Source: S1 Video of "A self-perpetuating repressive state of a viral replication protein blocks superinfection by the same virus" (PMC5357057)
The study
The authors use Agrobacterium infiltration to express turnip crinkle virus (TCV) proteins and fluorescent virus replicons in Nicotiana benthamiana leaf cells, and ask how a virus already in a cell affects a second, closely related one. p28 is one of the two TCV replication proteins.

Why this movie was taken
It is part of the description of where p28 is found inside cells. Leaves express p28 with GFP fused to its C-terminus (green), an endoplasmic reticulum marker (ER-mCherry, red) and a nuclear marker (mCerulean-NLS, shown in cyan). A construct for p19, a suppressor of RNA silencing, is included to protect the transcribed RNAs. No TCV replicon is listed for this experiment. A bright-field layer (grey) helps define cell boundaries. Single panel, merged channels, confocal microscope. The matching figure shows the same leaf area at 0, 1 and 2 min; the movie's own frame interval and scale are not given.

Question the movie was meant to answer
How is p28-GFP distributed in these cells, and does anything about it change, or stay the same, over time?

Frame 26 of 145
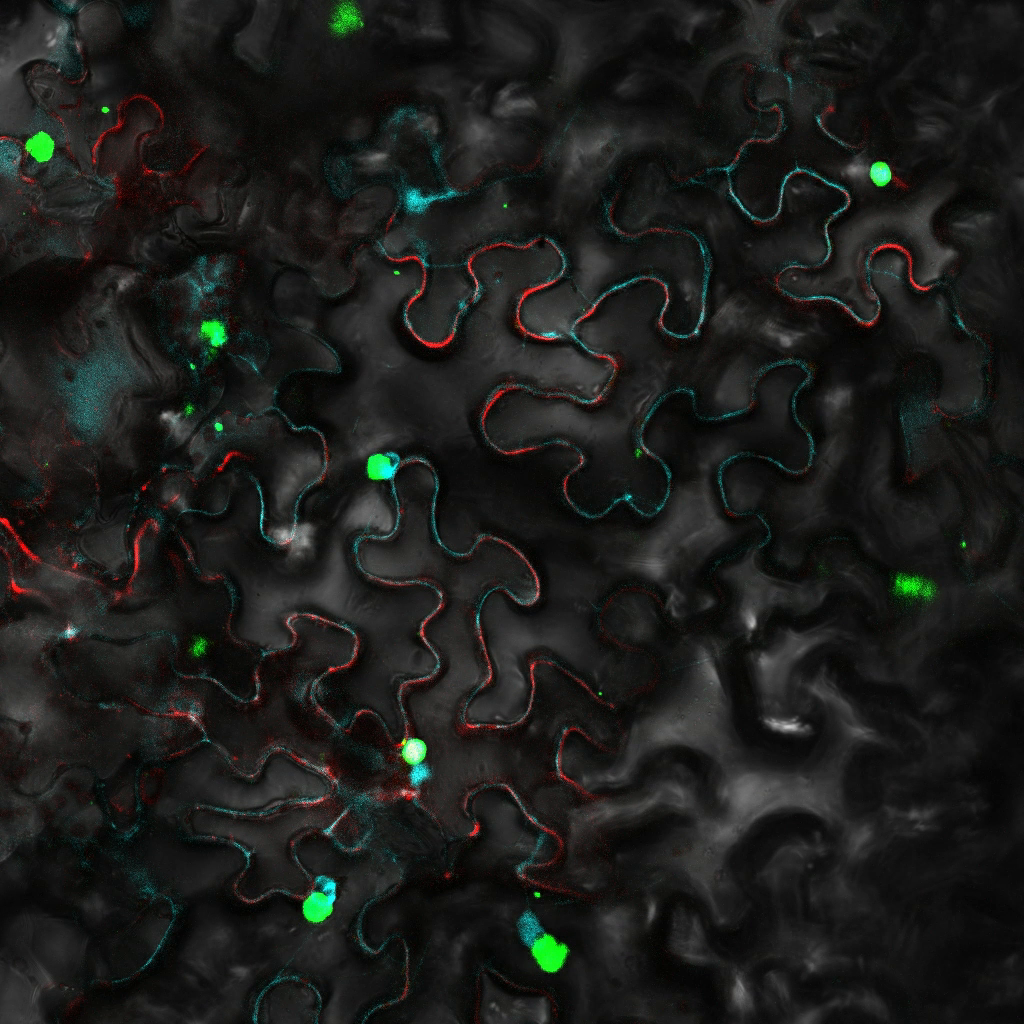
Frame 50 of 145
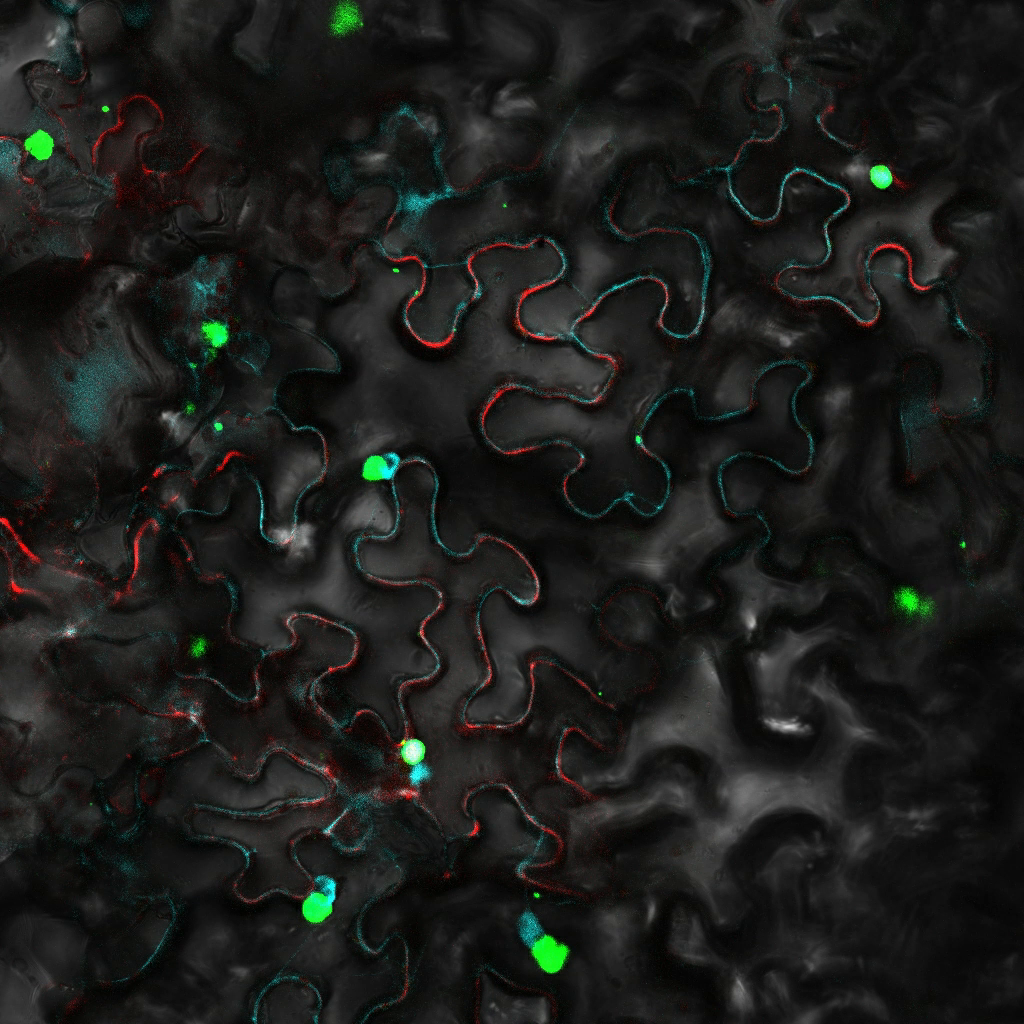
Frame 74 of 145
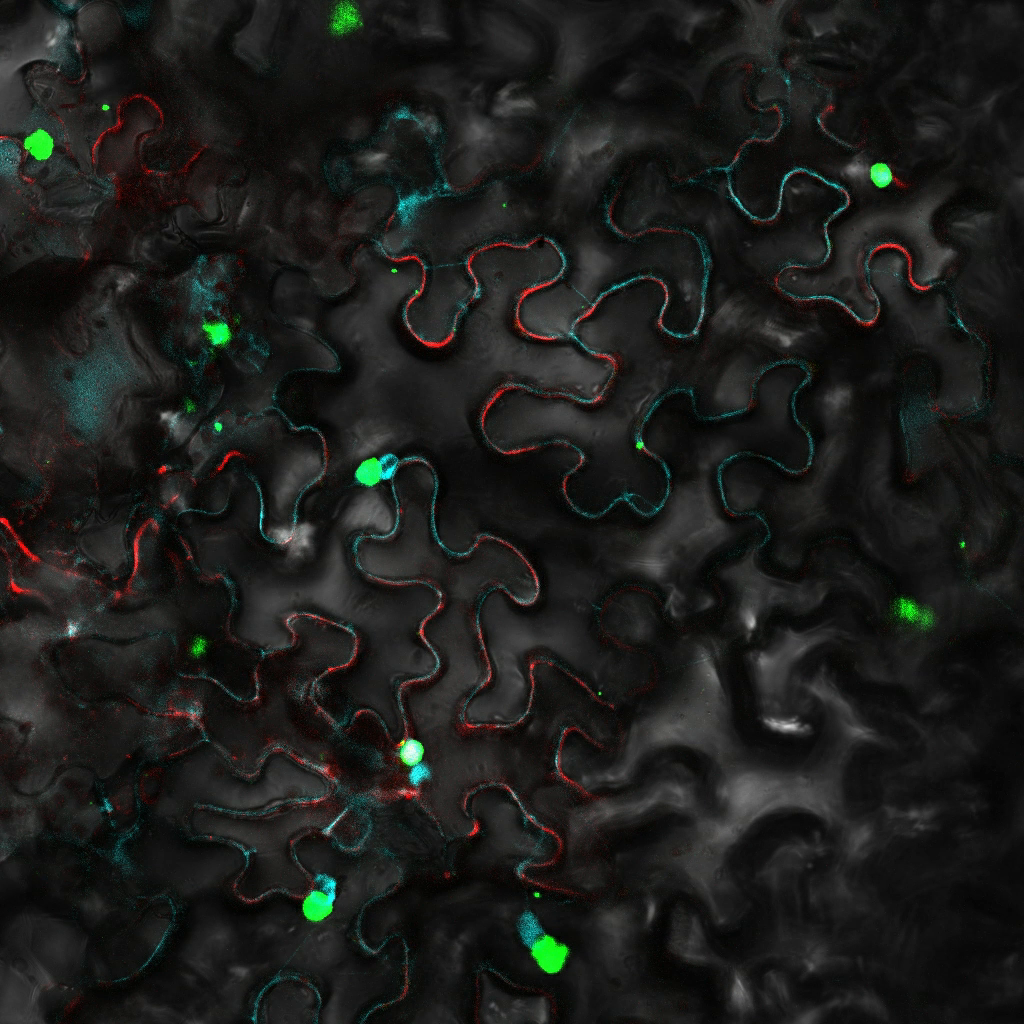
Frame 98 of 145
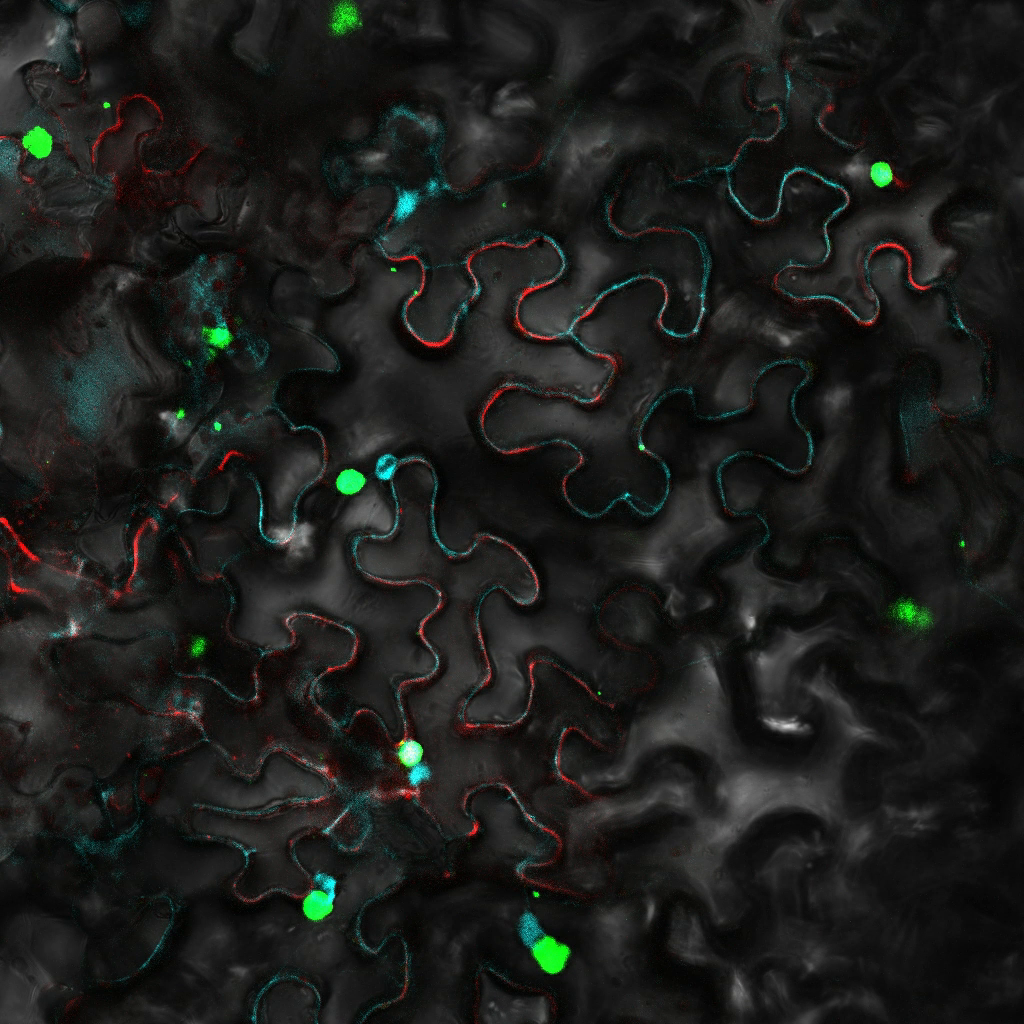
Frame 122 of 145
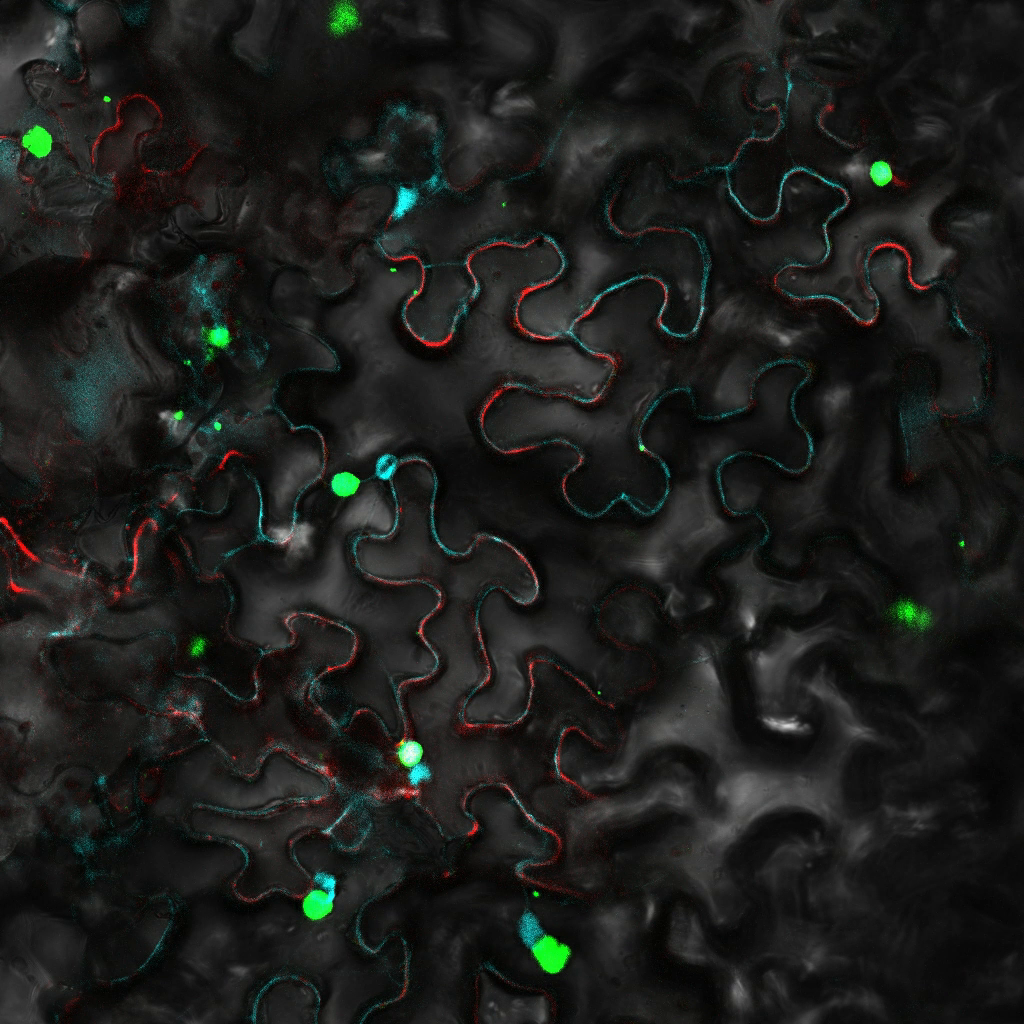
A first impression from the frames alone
A thin mCerulean-labelled thread joins the departing p28 body to its nucleus. Frames show a strand ahead of the body at frame 74, a faint thread behind it at frame 98, and a thread spanning the gap at frame 122, where it meets the body at a drawn-out point. Most of the travel falls between frames 74 and 98, and the body then slows. In plant cells, transvacuolar strands carry actin-driven streaming (established knowledge). The thread may therefore be the track the body rides, a cytoplasmic tether that limits its escape, or a strand pulled out as they part (inference). The pointed outline hints at tension. No actin, motor or membrane marker separates these options.

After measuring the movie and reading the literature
Thin strand links viral clump to plant nucleus
In one plant cell, a thin strand of cytoplasm is seen between a clump of viral p28 protein and the nucleus it has just moved away from; it is most likely an ordinary streaming route, but one slow movie cannot show whether it guides, holds or merely trails the clump.

In these leaf cells p28-GFP gathers into bodies about as large as nuclei. Of four body-nucleus pairs in view, one comes apart during the movie, and a thin cyan thread is then seen between the two. Everything below concerns that one event.

What cannot be tested comes first. There is no actin, motor or membrane marker, no depth series and no cutting, so neither guidance nor tension can be shown. The test that the strand existed before the body left gave a weak answer: a faint strand lies ahead of the body in one of the five images before separation, stronger than all but 1.35% of random segments at a site chosen afterwards, and is not found there in the four earlier ones.

What is seen: the file holds seven images, each repeated. In the last, the thread stands 20 grey levels above flanks near zero and has the highest contrast of 60 directions around the body. In the image before it is near the noise limit. It is cyan without an ER-mCherry excess, like the thin cytoplasm at cell edges. Most of the travel, about 9.5 um, falls in one step. A slight point, 1.8 px, faces the thread.

The lead strand, gap thread and body path have slopes -0.51, -0.47 and -0.49. The second agreement is largely forced, because a link between parting objects lies near their axis. Only the lead strand is independent evidence for a route, and it is marginal. The body centre runs 3-6 px to one side, and no clear strand continues past the body afterwards.

The other movies help little. One S3 body touches red cytoplasm in 7 of 11 images and one S2 body sits in a cytoplasmic hub in 14 of 14, but another S2 body travels with almost no visible strand.

The paper reports the separation as focus a; the thread is not marked in Fig 3B, nor described in the passages I read. The nearest known result is that inert muNS inclusions in the same host ride myosin-driven streaming. Strands radiating from the nuclear region are also known. What remains new is one sequence of a large p28 body leaving a nucleus with such a strand between them.

My best reading, at about 60%, is an ordinary cytoplasmic strand along the body's route. A thread drawn out at parting (17%), a restraining strand (10%) and a chance projection (11%) are not excluded. Imaging Lifeact and a tonoplast marker in depth every second, then cutting the strand, would decide.

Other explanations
1. Thread newly drawn out as body and nucleus part (about 17%). For: the gap thread is visible only after the gap opens, is clearest in the last image, and meets a small point. Against: a faint strand of similar slope is already on the far side at frame 74, which the separation could not have drawn; but that strand is marginal, so this rival is not excluded.
2. The strand is the route and also restrains the body (about 10%). For: point of 1.8 px; step drops from 21.7 to 6.1 px. Against: earlier steps were equally small (3.7-7.3 px), the cell edge lies ahead, a thin sleeve widening round a large object gives the same point, and no force was measured.
3. Unconnected strand crossing in projection or moving into the plane by chance (about 11%). For: single plane, lateral offset of the body centre, strand absent earlier. Against: end-on contact with both objects in frame 122.
4. Compression or display artefact (about 2%). For: the frame 74 and 98 signals are near the noise limit and display is saturated in the body. Against: strong contrast in frame 122, top of 60 directions.

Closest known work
Nearest: PMC4591342 (opened). Same: foreign viral-protein inclusions (muNS) in N. benthamiana cytosol move passively with myosin-driven streaming, ~0.5-1.5 um/s. Different: small inert reovirus-derived bodies; the passages read describe no thread to a nucleus. Left as new: only one image sequence of a large p28 inclusion leaving a nucleus with a cytosol-labelled strand between them.
PMC5357057 (source, opened): same body and its separation; thread not described.
PMC5670102 (review, opened): CaMV P6 inclusions move on actin, large ones mostly stationary on microtubules (citing Harries 2009, not opened). Here a large body moves, motor unknown.
PMC1190192 (opened): transvacuolar strands radiate from the nuclear region to the cell periphery in tobacco cells; no inclusions.
PMC13680970 (passages opened): direct, indirect and flow models of organelle movement in N. benthamiana.
PMC3656112 (passages opened): TuMV 6K2 structures, actomyosin-dependent.
PMC10473198 (keyword passages opened) and PMC5788904 (passages opened): nothing on strands returned.

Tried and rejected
Rejected as full explanations: stage drift; a GFP-only strand (the thread is cyan); ER-mCherry in the thread (no red excess). Held frames: 7 images, so repeats inside a hold are not independent evidence.
Tests that came out against or weak: strand ahead of the body in the 4 earlier images, not found; a clear continuation beyond the body in the last 2 images, not found; outer lead strand only 1.35% in the null, with a site chosen afterwards; S2 body moving with no visible strand. The body centre lies off the fitted lines.
Failed measurements not used: nucleus segmentation locked onto a bright-field patch in the first 5 images; the frame 74 outline could not be separated from the nucleus on that side; in the frame 98 angular scan and at the lead site in frames 98 and 122, nucleus or body overlap contaminates the value.
My first draft put the track reading at 75% and used the agreement of three slopes as its main support. Lowered to 60%, because the gap-thread slope is not independent of the path and the lead strand is marginal.

